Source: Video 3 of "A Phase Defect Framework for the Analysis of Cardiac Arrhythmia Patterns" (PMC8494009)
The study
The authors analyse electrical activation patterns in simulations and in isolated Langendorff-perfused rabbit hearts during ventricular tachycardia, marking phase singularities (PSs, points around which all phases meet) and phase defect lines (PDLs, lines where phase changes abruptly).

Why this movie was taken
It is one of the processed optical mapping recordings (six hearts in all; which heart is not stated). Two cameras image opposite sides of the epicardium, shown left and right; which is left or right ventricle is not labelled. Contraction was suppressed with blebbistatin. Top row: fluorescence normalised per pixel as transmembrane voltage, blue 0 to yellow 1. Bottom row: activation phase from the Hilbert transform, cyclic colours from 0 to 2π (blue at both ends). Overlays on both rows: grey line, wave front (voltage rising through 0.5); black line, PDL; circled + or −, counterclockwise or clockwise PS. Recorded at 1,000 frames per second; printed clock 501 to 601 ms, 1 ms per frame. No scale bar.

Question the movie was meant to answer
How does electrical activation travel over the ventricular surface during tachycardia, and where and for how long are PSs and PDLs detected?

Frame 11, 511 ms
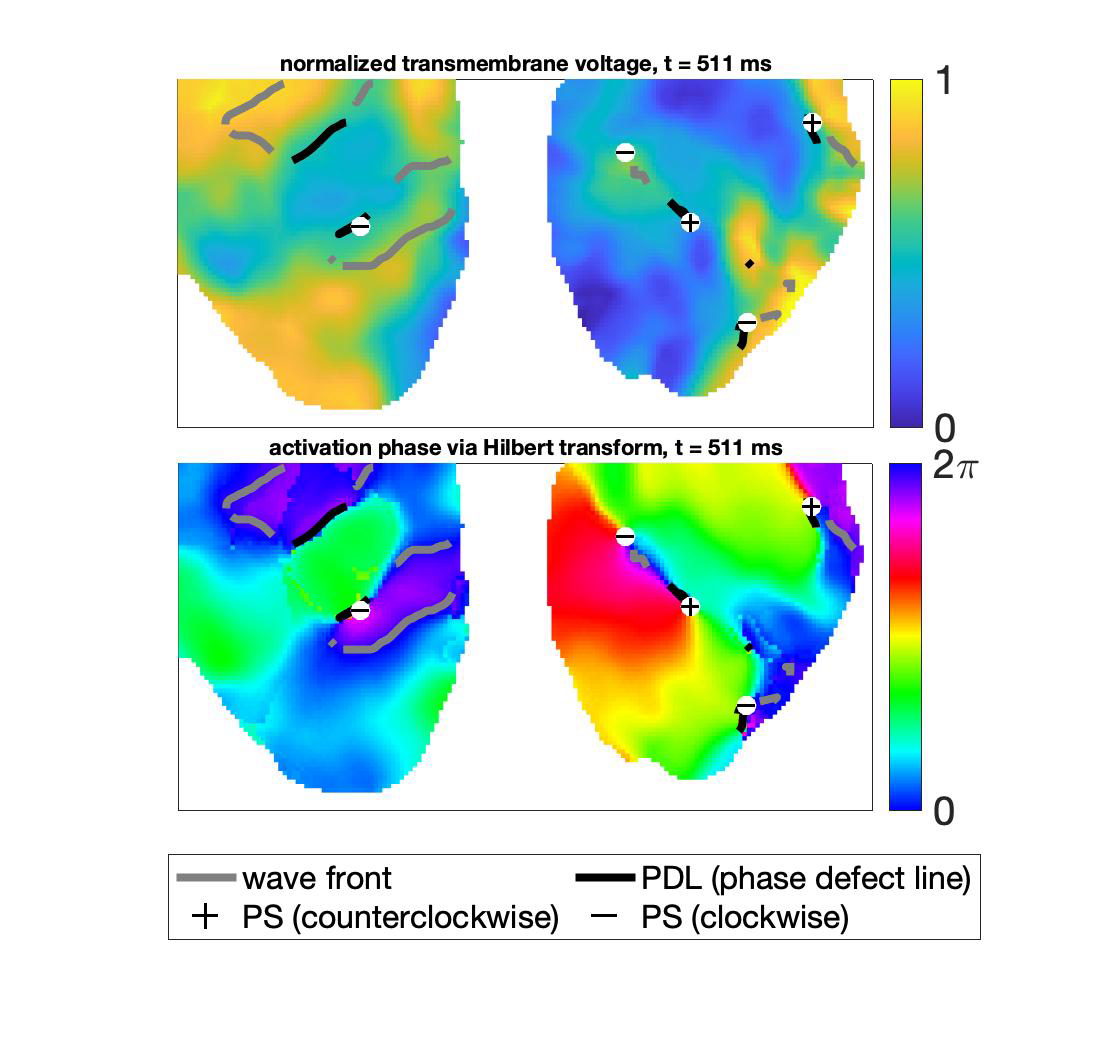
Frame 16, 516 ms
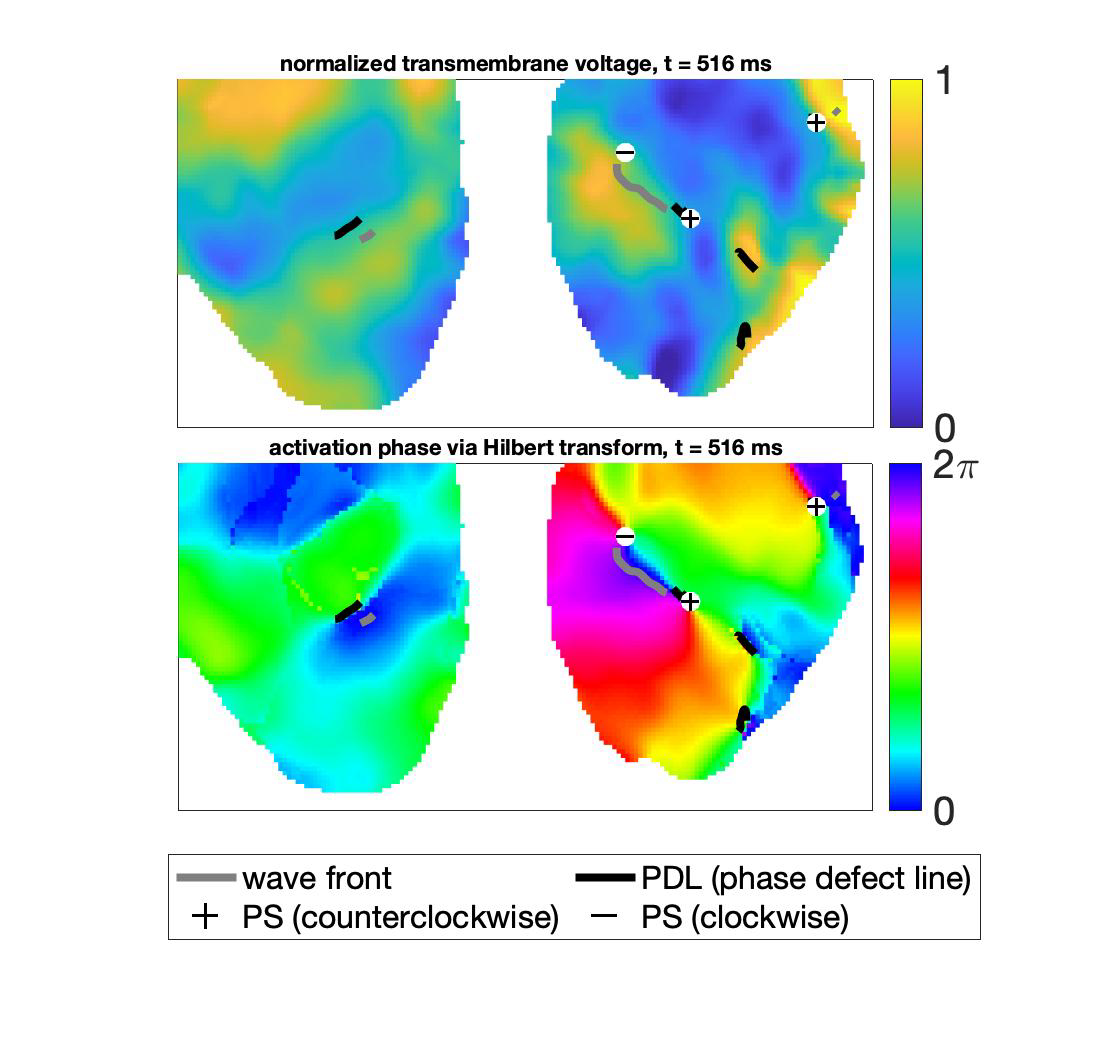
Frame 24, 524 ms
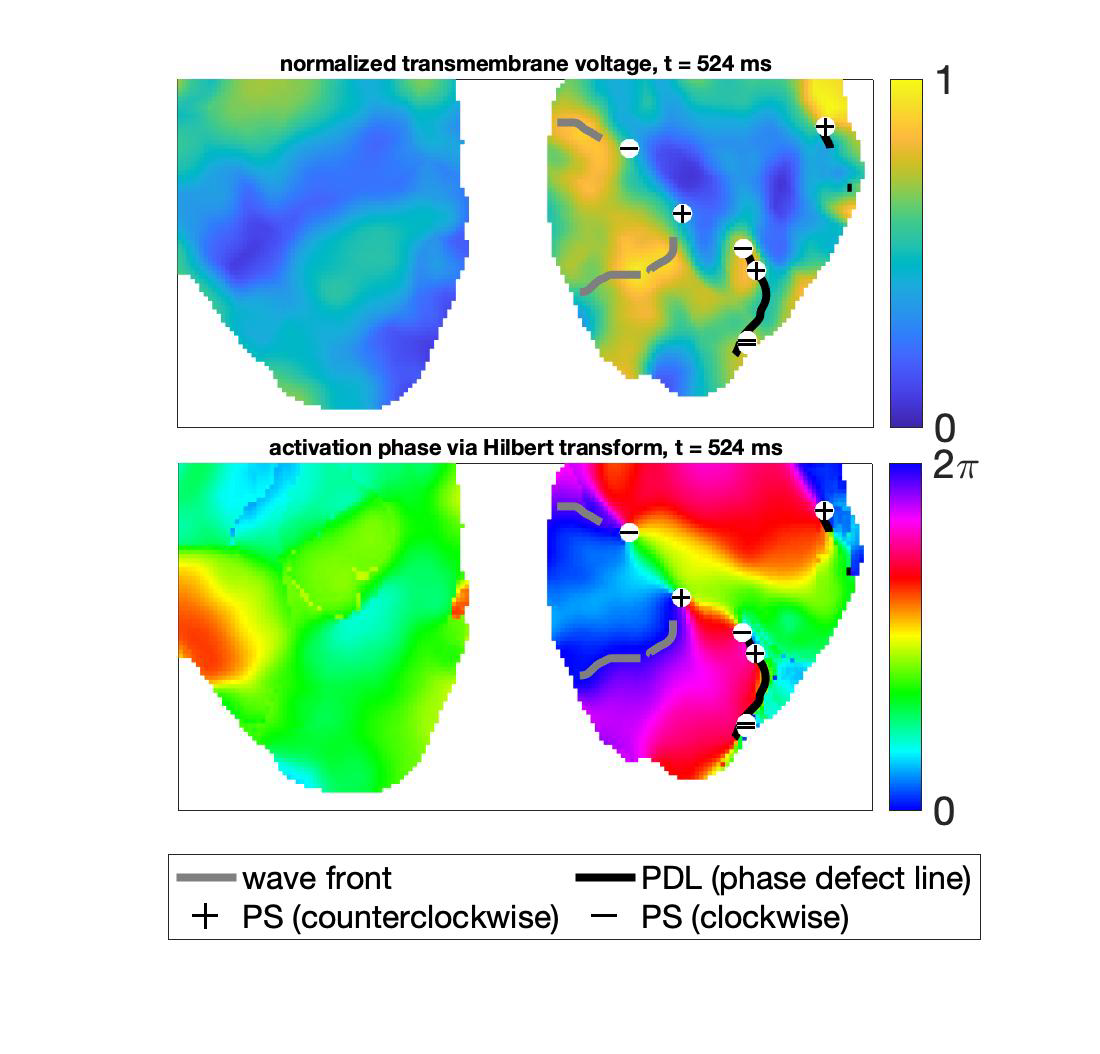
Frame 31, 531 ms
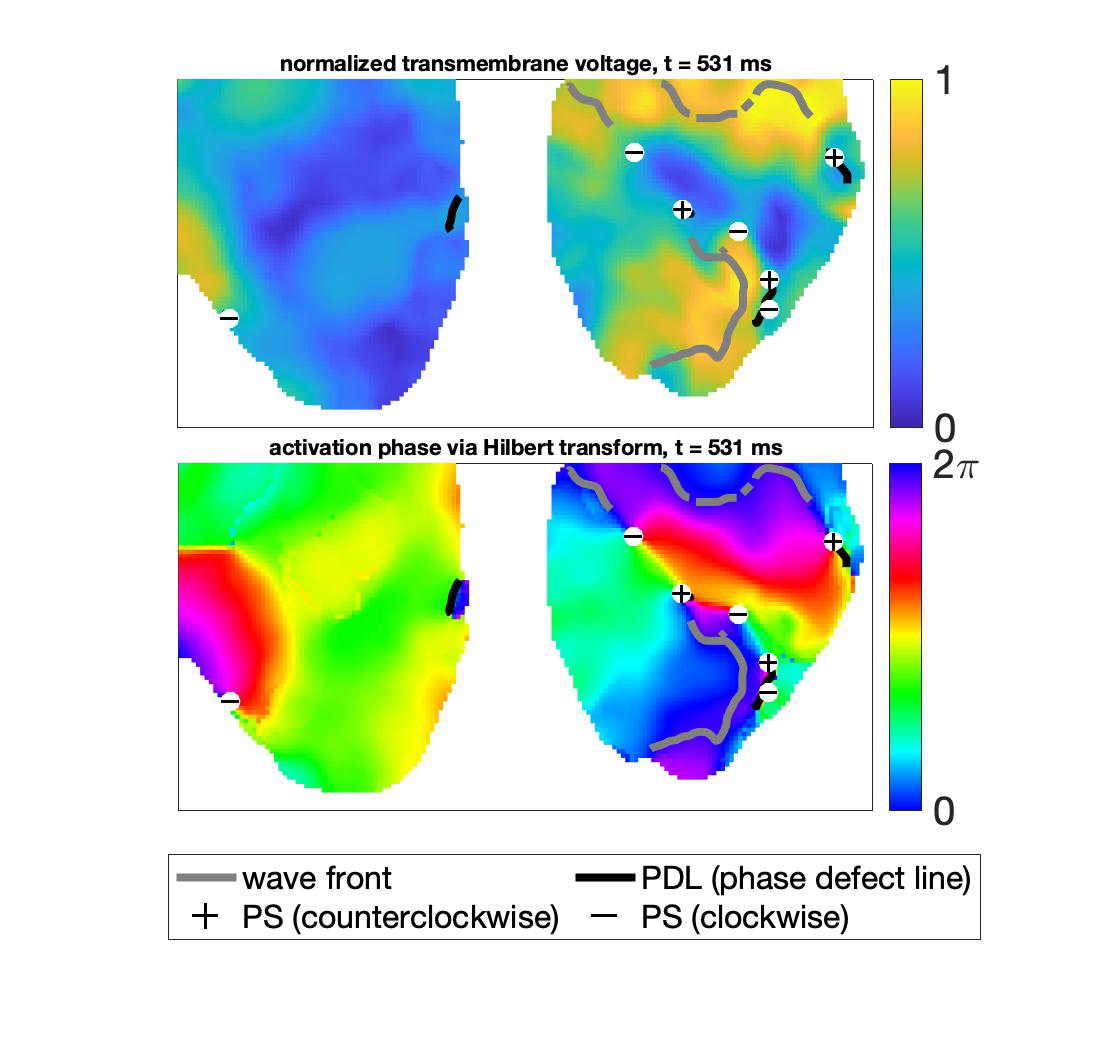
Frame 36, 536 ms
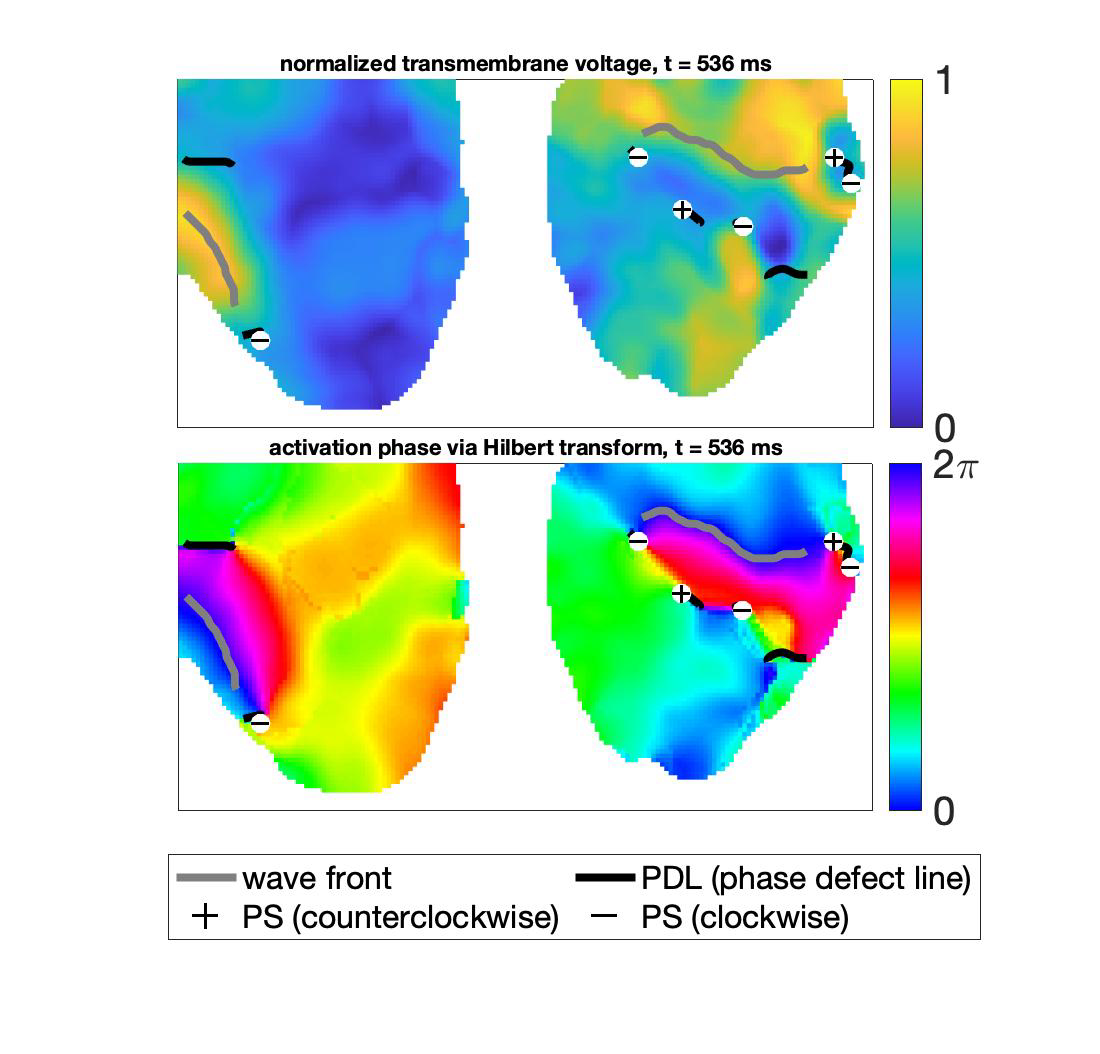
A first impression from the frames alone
The skipped-beat regions in the two views may be one patch of lateral wall seen from both sides. Seen in frames and notes: the left early-flank base peaks near 509 and 585 ms. The right basal outer edge has upstrokes near 506 and 585 ms. Both miss the cycle between. The intermediate beat is also weak and narrow elsewhere on both flanks (left about 535-545 ms, right outer flank about 541-545 ms), and the next is strong and broad on both (about 578-590 ms). A patch at the right outer flank rises ahead of its drawn front at 573-576 ms, just as the left early-flank edge depolarises. Established: with opposed cameras and matching image orientation, the left edge of one view adjoins the right edge of the other. Inference: the notes treated these as two separate 2:1 sites. They could be one continuous lateral region with 2:1 capture or large amplitude alternans, partly hidden between the views. That would also explain fronts that seem to arrive from nowhere at both edges.

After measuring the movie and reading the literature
Skipped beat may span both views' shared edge
In one short movie of a fast-beating rabbit heart, the left edge of one camera view and the right edge of the other both miss one weak beat at roughly matching heights, so they may be a single stretch of side wall, but only one skipped beat was recorded and the camera positions are not stated.

The heart fires about every 40 ms here, and a weak beat sits between two stronger ones. The first reader saw both outer flanks miss the weak beat and proposed one patch seen from two sides. Camera orientation, hidden tissue and a second skipped cycle are unavailable, so that idea can be weighed but not proved.

The observation holds, in one movie and for one beat. The left base peaks at 507 and 586 ms; lower on that flank there are peaks at 501, 539 and 580 ms. On the right edge sampled rows 14-22 and 50-58 skip, while rows 26-46 beat at 541-543 ms. Of 68 heights, 39 conduct the weak beat on the left and 20 on the right. All 20 lie within the 39, 29 skip on both and 19 disagree.

The match is suggestive rather than sharp. The two profiles correlate at 0.87, but 9 of 68 shifts do nearly as well, an unrelated pair of edges reaches 0.97 when shifted, and the match fades deeper than the outer strip. Timing helps: in the strong beat the lower right-view edge fires at 565-568 ms and the left-view edge at 567-570 ms, moving inward. The right basal rim fires at 584-585 ms, behind a line that stopped the right-view front and after the left base, as if reached from the hidden side. In the weak beat, however, the right low edge is silent when the left fires, so breakthrough from deeper layers stays open. Outlines and edge pairing favour adjacency in 3 of 3 movies, mildly. I put one shared wall at about 0.65.

Three parts of the interpretation fail or cannot be tested. The supposedly early right-flank patch is not early. The deficit is not confined to this wall: 34 of 68 rows of the left view's right edge also lack the weak beat, and it is reduced at several other sites, though not in the right basal lobe. One skipped cycle cannot show 2:1 capture.

A matched basal skip recurs in 1 of 2 other movies: Video 2, not Video 1. Their near-identical outlines suggest that they may not be separate hearts.

The paper's passages and its three experimental figures do not report this. The nearest opened paper shows alternate-wave block beside a simulated spiral (PMC4935945). What remains is a modest instance and a caution: structures counted separately in two views may be one.

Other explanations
1) Two separate skipped sites that happen to lie at similar heights. For: unseen gap; strips of unequal height (39 v 20 rows); coarse match; Video 1 disagrees. Against: nesting of 20 of 20 rows, timing across the gap. About 0.25.

2) Cause of the skip: one beat that was weak over much of the heart, or transient alternation. For: weak upstroke smaller in 82% of right-view pixels (the left-view 93% is inflated because some upstrokes began before the window). Against: the right basal lobe is not weakened (row 4 inside the rim 0.71-0.81 v 0.48-0.72; right columns 24-35 0.60 v 0.61). So it is widespread, not global. Compatible with one shared wall; about 0.6 as cause, two beats only.

3) Breakthrough from deeper layers at the edges, which the paper invokes generally. For: weak-beat front on the left at 527-528 ms with a silent right low edge. Not testable; about 0.3 for the left front.

4) Display or edge artefact. Against: adjacent rows of the same strips carry the beat. About 0.05.

5) One image flipped, so left adjoins left. Against: weaker pairing in 3 of 3 movies (0.59, 0.78, 0.56 v 0.89, 0.88, 0.75) and poorer outline fit, neither decisive. About 0.1.

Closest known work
Nearest opened: PMC4935945 (simulation, Ghent): a spiral wave drives a long-refractory patch where each second wave is blocked and the blocked area grows. Same: alternate-wave block beside a reentrant source. Differs: sustained, simulated, no camera views.

PMC5811559 (opened): panoramic mapping joins several cameras on one surface and down-weights edges. Same: joining views is standard. Differs: no skipped beat in passages read.

PMC6516663 (opened): discordant alternans before reentry in paced rabbit hearts. Differs: pacing.

PMC13327769 (opened): panoramic rabbit mapping including ventricular tachycardia; no skipped lateral wall in passages read.

PMC5655020 (not opened; title and abstract opening): discordant alternans in rabbit hearts.

Left as new: only this instance, one missed beat at two probably adjoining edges of this recording.

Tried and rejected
Lagged edge correlation as proof of adjacency: rejected, since the rhythm is periodic, mismatched rows score 0.65-0.79, and the opposite pair of edges scores 0.86, 0.76, 0.78. The shift rank of 1/68 in a check as a significance test: withdrawn, since the profiles are smooth and 9 of 68 shifts do nearly as well. Silhouette mirroring: mild support only. Early right-flank patch at 573-576 ms: rejected. Skip confined to the lateral wall: rejected. A beat weak everywhere: rejected, the right basal lobe is not weaker. Window amplitudes for the left view's right half and centre in a check: discarded, the weak upstroke began before the window. Other movies as independent hearts: not assumed.

